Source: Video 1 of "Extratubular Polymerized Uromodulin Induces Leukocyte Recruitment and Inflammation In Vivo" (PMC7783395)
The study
Uromodulin is a kidney protein that forms polymers (pUMOD) in the tubular lumen and urine. The authors inject pUMOD or control solutions into the scrotum of wild-type C57BL/6 mice and, two hours later, film the exposed cremaster muscle of the anaesthetised mouse to test whether pUMOD affects the behaviour of leukocytes in small vessels.

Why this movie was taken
It is labelled "control", which in the paper means injection of vehicle (0.9% saline) without pUMOD; it appears to be the comparison for a pUMOD movie. One panel, greyscale, with no fluorescent marker described for this recording. The paper says postcapillary venules were recorded, through a 40x water-immersion objective with a CCD camera, while the muscle was superfused with warmed buffer. The printed clock runs from 00:00 to 00:15 s over 376 frames (about 0.04 s per frame). Scale bar 20 µm.

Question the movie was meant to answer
How do leukocytes behave in a venule of a saline-injected mouse: do they pass freely, roll along the wall or stay attached, and how many do each?

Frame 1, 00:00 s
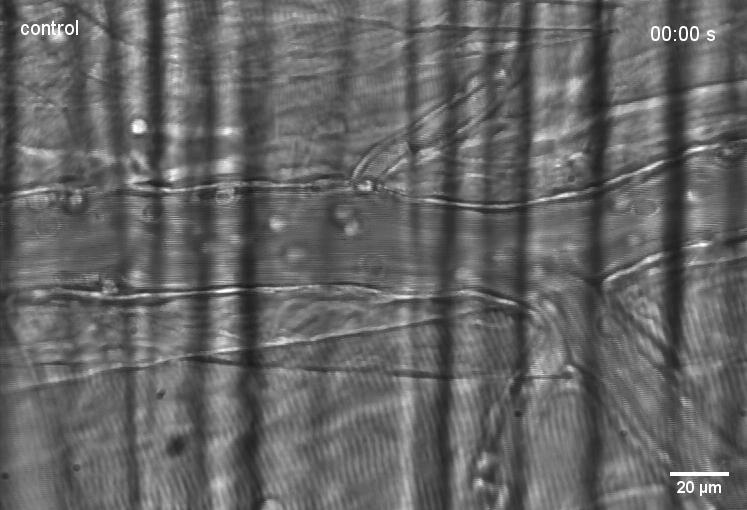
A postcapillary venule, about 35 µm wide by the scale bar, drains blood through the striated fibres of the cremaster muscle. A wider side branch meets it on one side and a narrow, capillary-sized vessel on the other. The thin endothelial lining with its basement membrane is probably what refracts light into the sharp wall lines.

Red cells carry most of the flow and move too fast to be resolved, so the lumen looks smooth and finely streaked. Against it, about ten rounded cells of leukocyte size stand out, some beside the wall lines and others apparently mid-lumen. Because the vessel is a tube seen from above, the latter may be touching its near or far wall, and their differing focus fits different depths. Being resolved at all suggests they move far more slowly than the red cells.

In exteriorised cremaster, surgery itself is known to bring endothelial P-selectin to the surface within minutes; leukocytes bind it through PSGL-1 and roll, and chemokine-activated integrins can then arrest them. Saline therefore sets the background against which any pUMOD effect must be judged. Leukocytes already appear to be interacting with this venule, but one frame cannot separate rolling from firm adhesion or give flow direction.

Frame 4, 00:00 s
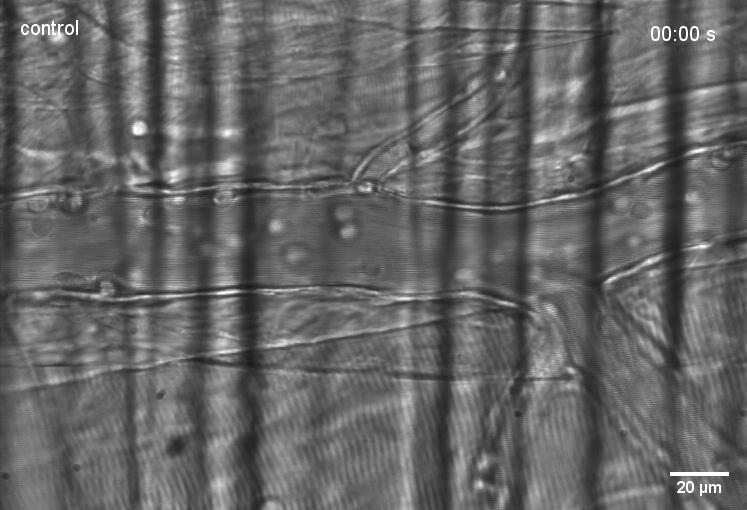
Some of the leukocytes creep while others hold their place, so this venule probably has both rolling and attached cells, although about 0.12 s is too short to prove firm adhesion. Measured against the muscle, which itself shifts slightly sideways, the outlined cell nearest the downstream end, another outlined cell and the lower member of the close pair each advance about 1–1.5 µm, or roughly 8–13 µm/s. Their neighbour in the pair and the cells against both wall lines barely move.

The moving cells travel away from the junction with the wider branch, and cells beyond the junction appear to shift toward it. That direction fits converging venous drainage.

Blood still streams past unresolved, so the slow cells cannot be free in the central flow. They are more likely touching the near or far wall, with drag balanced by selectin bonds that, in other venules, form at the front and break at the rear.

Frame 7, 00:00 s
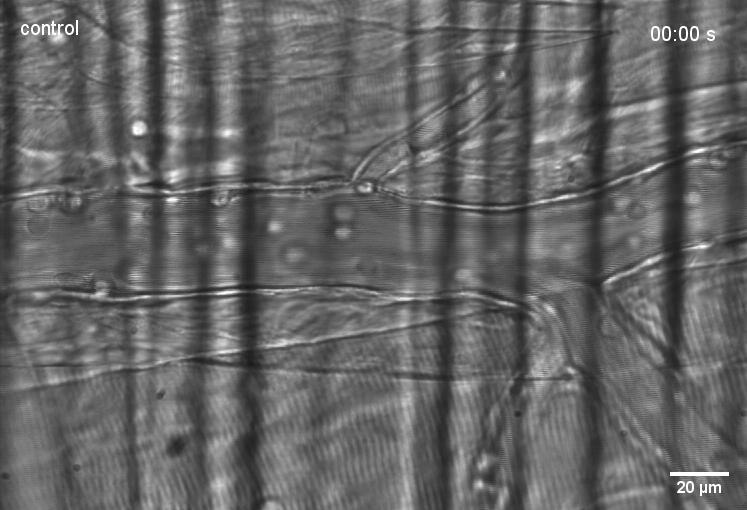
Rolling now extends to cells seen in profile at the vessel edges. The leukocyte at the lower wall line advances nearly 2 µm downstream and the one at the upper wall line about 1 µm, while the muscle stays in register. The earlier impression that the wall cells barely move therefore does not hold for these two; they may roll in a stop-and-go way, but the intervals are too brief to be sure.

In the close pair, the lower cell slides another 1.5–2 µm, about 15 µm/s, and draws level with its nearly stationary partner. Neighbours under similar flow can thus differ in speed, probably because they have different numbers of selectin bonds, or stronger integrin engagement in the slower cell. They may also sit on opposite walls. The outlined cell farthest downstream keeps creeping, by about 1 µm.

Several other cells hold position, but roughly 0.12 s still cannot separate a pause from firm arrest.

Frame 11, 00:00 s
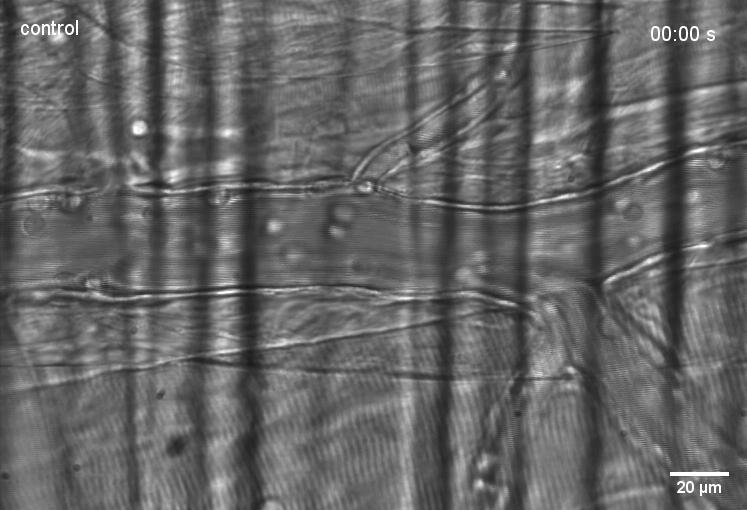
Rolling continues at a similar pace, and the difference between rolling and stationary leukocytes becomes clearer. The lower cell of the close pair advances about 1.7 µm in roughly 0.16 s, near 10 µm/s, and its centre now lies slightly downstream of its partner, which has hardly moved. The leukocyte at the lower wall line advances about 2 µm, and the outlined cell farthest downstream about 1 µm. Sustained motion at this speed fits continual making and breaking of selectin bonds.

The pair's partner and one cell at the upper wall line hold position, and the bright cell just downstream of the pair creeps by less than 1 µm. Having been nearly still across about 0.4 s, they may be integrin-arrested, but a pause remains possible; firm adhesion is commonly scored only after 30 s (PMC7700516), longer than this movie.

Just downstream of the side-branch mouth, rounded profiles become visible beside a blurred cell that itself stays put and keeps its contrast. A focus change alone would have altered both, so they are probably leukocytes arriving along the wall and rolling past it.

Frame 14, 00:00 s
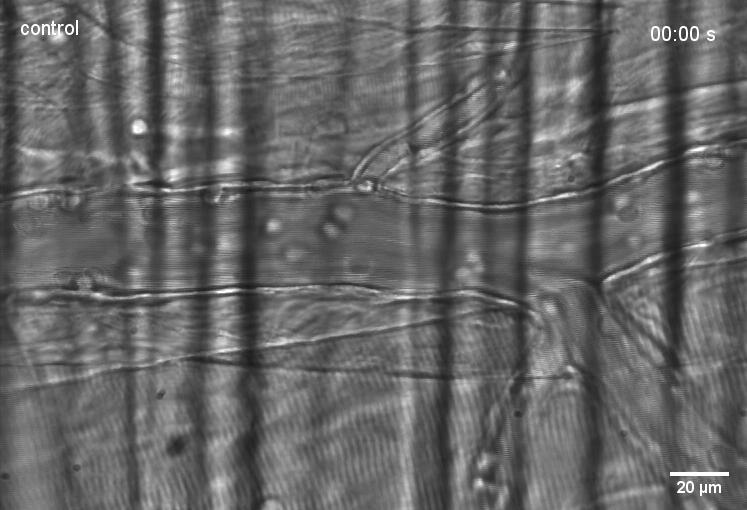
Rolling continues, and the fastest slow cell is now at the vessel edge: the leukocyte beside the lower wall line slides about 3.5 µm downstream in roughly 0.12 s, near 30 µm/s, with the muscle in register. That is about twice its earlier pace and supports stop-and-go rolling. A likely cause is that several selectin bonds at its rear released before new ones at the front could slow it. A second outline separates just upstream of it, apparently another leukocyte it had overlapped, so its speed is approximate.

The lower cell of the close pair keeps its steadier pace, about 1.5–2 µm, moving further past its stationary partner. The bright cell downstream of them hardly moves. This strengthens the case for locally different adhesion but still does not prove arrest.

Near the side-branch mouth, the newly visible profiles slide about 1.5 µm downstream, near 13 µm/s, past the blurred cell, which does not move. They are therefore rolling leukocytes and not a focus effect. The bright spot inside the mouth has been there since the first frame, so it is not a leukocyte entering from the branch.

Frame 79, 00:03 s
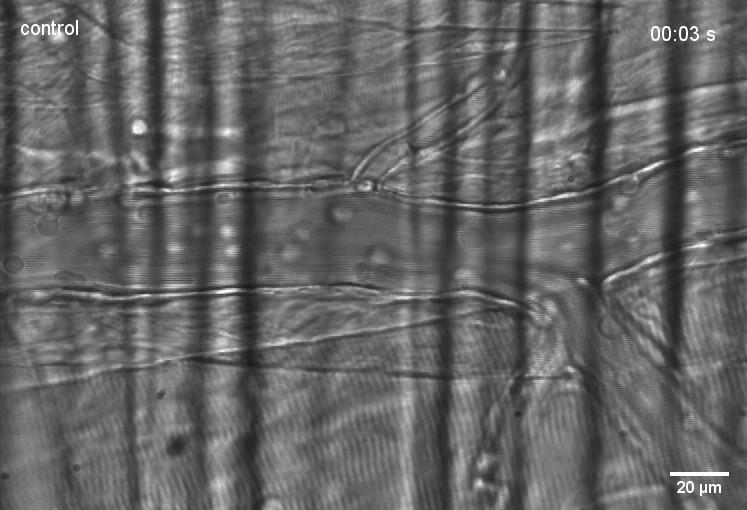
Over these roughly 2–3 s the venule replaces or moves on many of its leukocytes while new ones roll in, so rolling here behaves as a continuing traffic. The bright cell that had hardly moved has let go: it crept, then sped up, and now lies about 16 µm downstream of its first position. It was pausing, not arrested.

The lower cell of the close pair has rolled about 40 µm, an average near 13 µm/s, and catches up with it. In the last 0.5 s the bright cell covers about 4.5 µm (9 µm/s), while the other covers about 11.5 µm (24 µm/s) and draws level, probably on fewer or shorter-lived selectin bonds.

The pair's partner, just inside the upper wall near the capillary mouth, still sits at its site after 3 s, so stronger attachment, perhaps through integrins, is now more likely there. A blurred cell below it also stays. At the lower wall the low oval cell has kept its place since the first frame, when a roller partly hid it. The upper-wall cluster downstream mixes rollers with profiles that do not move.

A rounded outline stays at the wall inside the side branch, and other leukocytes roll down that branch toward the junction, so the branch also supplies leukocytes.

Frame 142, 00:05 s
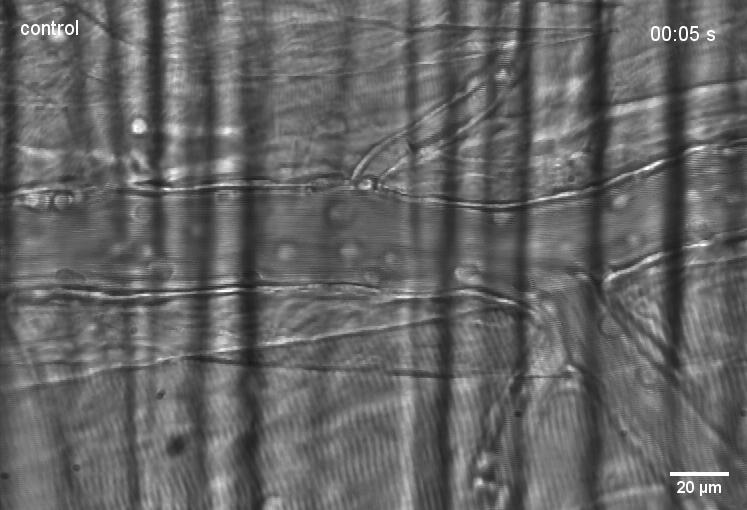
A stable subset of leukocytes now stands apart from the rolling traffic. The low oval cell at the lower wall, the small profile at the upper wall and the outlined cell just inside it downstream hold their sites over about 2 s, the last with well under 1 µm of creep. The dark-rimmed partner of the former pair, near the capillary mouth, and the blurred cell below it also remain. Neighbours roll past under the same flow, so stronger attachment is likely, perhaps through chemokine-activated β2 integrins on endothelial ICAM-1. The oval cell's low shape could reflect spreading, though a bulging endothelial nucleus could also give a low, fixed wall profile. All this still falls short of the usual 30 s criterion.

In the upper-wall cluster farther downstream, two rounded cells creep about 3–5 µm in the last 0.5 s, near 8 µm/s, and roll across fixed profiles that lie beneath them. Toward the lower wall one outlined cell moves at about 10 µm/s, while a bright cell upstream of it slides nearly 13 µm, near 27 µm/s.

In the side branch, a second leukocyte rolls toward the junction at about 7 µm/s while the outlined cell at the wall stays. So rolling and probable short-term adhesion coexist in this saline control.

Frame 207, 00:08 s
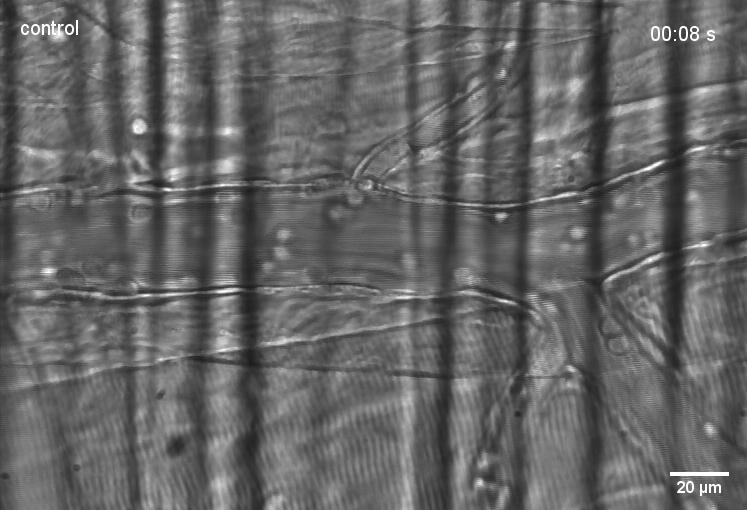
The stationary subset persists after about 3 s more: the low oval cell at the lower wall, the small upper-wall profile, the outlined cell just inside it (creeping under 1 µm) and the dark-rimmed cell near the capillary mouth. Durable adhesion is therefore more likely than a brief pause, and bonds strong enough to resist this flow, probably integrin–ICAM-1, would explain it. The oval and dark-rimmed cells have now held for about 8 s, still well short of the 30 s criterion.

A clear contrast between holding and rolling appears below the capillary mouth, where three bright cells briefly lie together. The middle one is the blurred cell that has been there from the start and does not move in the last half second. The other two roll past on either side, each covering about 7 µm (near 14 µm/s). A darker cell slides past the oval one near 10 µm/s, and a bright cell just downstream moves at about 7 µm/s. With flow shared by such close neighbours, differing adhesion is the likelier cause, though they may lie at different depths.

In the side branch, the outlined cell stays beside the wall, and the leukocyte that rolled down the branch has slowed to 2–3 µm/s as it reaches it. Interaction there begins before the junction.

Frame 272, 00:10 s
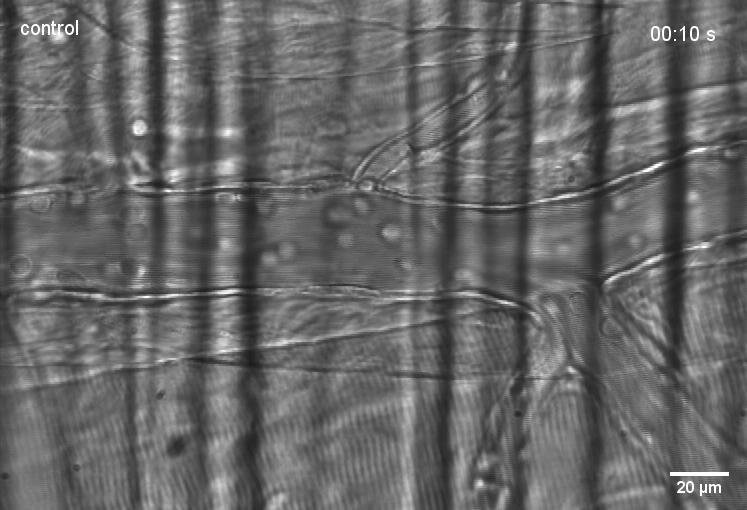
A leukocyte that had held its place since the start now lets go. The blurred cell below the capillary mouth had crept only about 5–6 µm in 10 s, but in the last half second it moves about 2.4 µm (5 µm/s). As it starts, a roller closes on it, advancing about 8 µm (near 16 µm/s) until little more than a cell diameter separates their centres. Its bonds may simply have failed, or the approaching cell may have disturbed the flow around it; it was already moving while the roller was still about 10 µm away, so a collision did not start it.

Elsewhere rolling continues with a spread of speeds. Three leukocytes upstream cover roughly 10 µm each, near 20 µm/s. Different selectin bond numbers or lifetimes probably explain the spread, although depth and cell size could contribute.

The dark-rimmed leukocyte just inside the upper wall, beside the capillary mouth, has barely moved since the first frame while others pass. The low oval cell also keeps its place, about 11 s in all, as does the small upper-wall profile. The outlined cell near the latter has begun to creep downstream, so its attachment was strong but not permanent.

In the side branch, one outlined cell stays at the wall and the one beside it has moved on; another outline lies nearer the junction.

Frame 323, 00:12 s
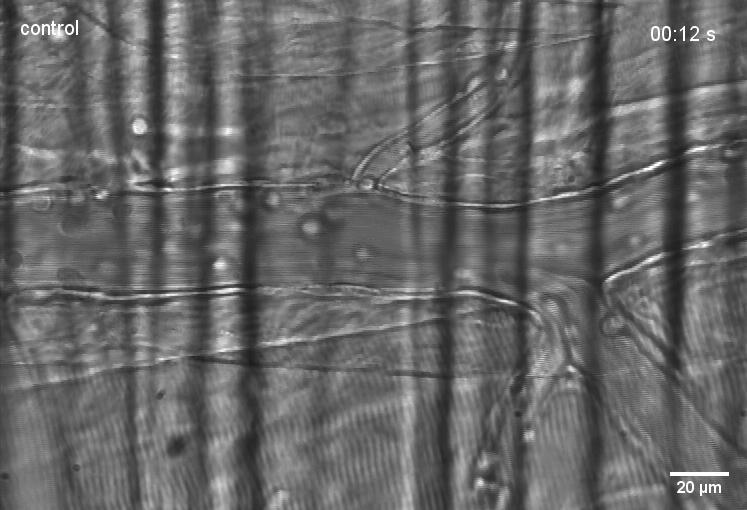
Rolling leukocytes keep turning over, but supply from upstream is now faltering. Just upstream of the capillary mouth almost no slow cells follow, against about two at a time 2 s ago, while the stretch below the mouth still carries about as many as before. Blood flow remains unresolved, so a gap in leukocyte arrival is more likely than a change in endothelial adhesiveness.

Rolling speeds differ about sixfold. Over the last half second the leading cell upstream of the others advances nearly 13 µm (27 µm/s), a bright-centred leukocyte about 8.5 µm (18 µm/s), one near the upper wall about 5.5 µm (11 µm/s), and a bright cell toward the lower wall only about 2 µm (4 µm/s), probably held by more or longer-lived selectin bonds.

The dark-rimmed cell beside the capillary mouth remains, though the bright-centred roller passes close beside it and partly masks it; it has drifted only about 2.5 µm in nearly 13 s. The small upper-wall profile and the low oval cell also remain. The outlined cell near the small profile keeps creeping at 1–2 µm/s.

In the side branch, a roller slides past the outlined cell at the wall without shifting it, which supports firm attachment there.

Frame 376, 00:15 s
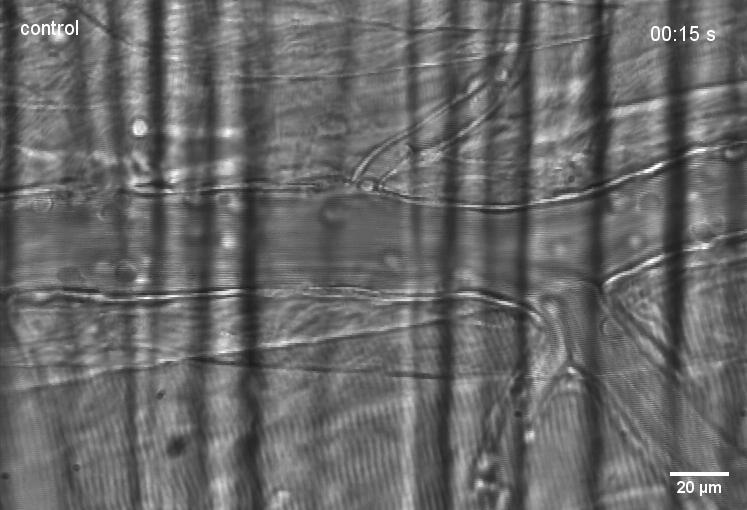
Rolling with rapid turnover remains the main leukocyte behaviour in this saline control, alongside a small, apparently adherent minority. The bright-centred and slow bright cells of 2–3 s ago have left their sites. Over the last half second, an outlined leukocyte at the lower wall rolls about 9 µm, near 20 µm/s, toward the still oval cell, while a bright mid-lumen cell moves more slowly, near 10 µm/s.

The dark-rimmed cell near the capillary mouth has now stayed through the whole 15 s with only about 2.5 µm of downstream drift, and that drift relative to the muscle shows it is a cell on the vessel wall and not fixed tissue. The low oval cell and the outlined cell at the side-branch wall have also held for 15 s, and the small upper-wall profile for at least 13 s. Integrin arrest is increasingly likely for these, although the fixed wall profiles could include endothelial nuclei, and the movie ends before 30 s.

The gap in supply has moved on: the vessel just below the capillary mouth carries no rollers, while new leukocytes approach from upstream, including a newly visible pair at the lower wall above the junction. A travelling gap supports uneven supply rather than lost endothelial adhesiveness. Freely flowing leukocytes cannot be resolved, so the rolling fraction cannot be calculated.

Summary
The venule collects blood from a side branch while its endothelium slows leukocytes against the wall. Red cells stream past unresolved, but leukocytes roll from the first frames (00:00 s), mostly at about 5–25 µm/s, with bursts near 30 µm/s and a few cells near 40 µm/s. Selectin bonds, probably P-selectin exposed by the surgery, would explain this: in exteriorised cremaster, early rolling depends on P-selectin (PMC4396399).

By 00:03 s a bright cell that had hardly moved has let go, and the lower cell of the pair catches up with it. At 00:08 s two rollers pass either side of a third cell that stays still. Near 00:10 s that cell, in place from the start, begins to move. From 00:12 s few leukocytes arrive upstream of the capillary mouth, and by 00:15 s this gap has travelled below it, so supply is uneven.

A minority hold on throughout: a dark-rimmed cell near the capillary mouth, a low oval cell at the lower wall, small upper-wall profiles and an outlined cell in the side branch. Saline-injected muscle is therefore not free of leukocyte interactions.

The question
The movie answers it partly. Rolling dominates: just below the capillary mouth about 20 slow cells pass in 15 s, or roughly 80 per minute, approximate because faint or overlapping cells are hard to separate.

About five or six sites stay occupied for most or all of the movie: the dark-rimmed and oval cells, two or three small profiles along the upper wall, and one cell in the side branch. Some of the small fixed profiles could be endothelial nuclei, and blurred spots farther upstream are also fixed but may be tissue. Another cell creeps at 2 µm/s or less throughout, between rolling and arrest. None can meet the usual 30 s criterion (PMC7700516) in a 15 s movie. Free passage cannot be counted, because fast leukocytes are unresolved. This is one venule, and by itself it says nothing about pUMOD.

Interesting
1. A leukocyte held for about 10 s and then let go. It crept only 5–6 µm, then sped up from about 5 to nearly 20 µm/s within about 1.5 s. It started as a roller approached, but before they touched. Adhesion was reversible; whether the neighbour helped is a guess. Confidence is high for the release and low for the cause. Tracking labelled neutrophils for minutes, with and without β2-integrin blockade, would test this.

2. The whole tissue jumps by about 0.3 µm every 13 frames, 1.9 Hz. Breathing is likely: for an anaesthetised mouse, about 1 Hz breathing and 6 Hz heartbeat are typical (PMC6037484), and 1.9 Hz is nearer the first. The rhythm is clear, but its cause is a guess. Recording respiration and ECG alongside, and registering frames to the muscle, would identify it.

3. Attachment begins in the side branch. One outlined cell stays at its wall for the whole movie while others roll down toward the junction; one slows to about 2 µm/s beside it, and a later one slides past. Feeding venules could retain leukocytes before the junction. Confidence is moderate to high for the holding, low for the reason. P-selectin and ICAM-1 labelling would compare the segments.

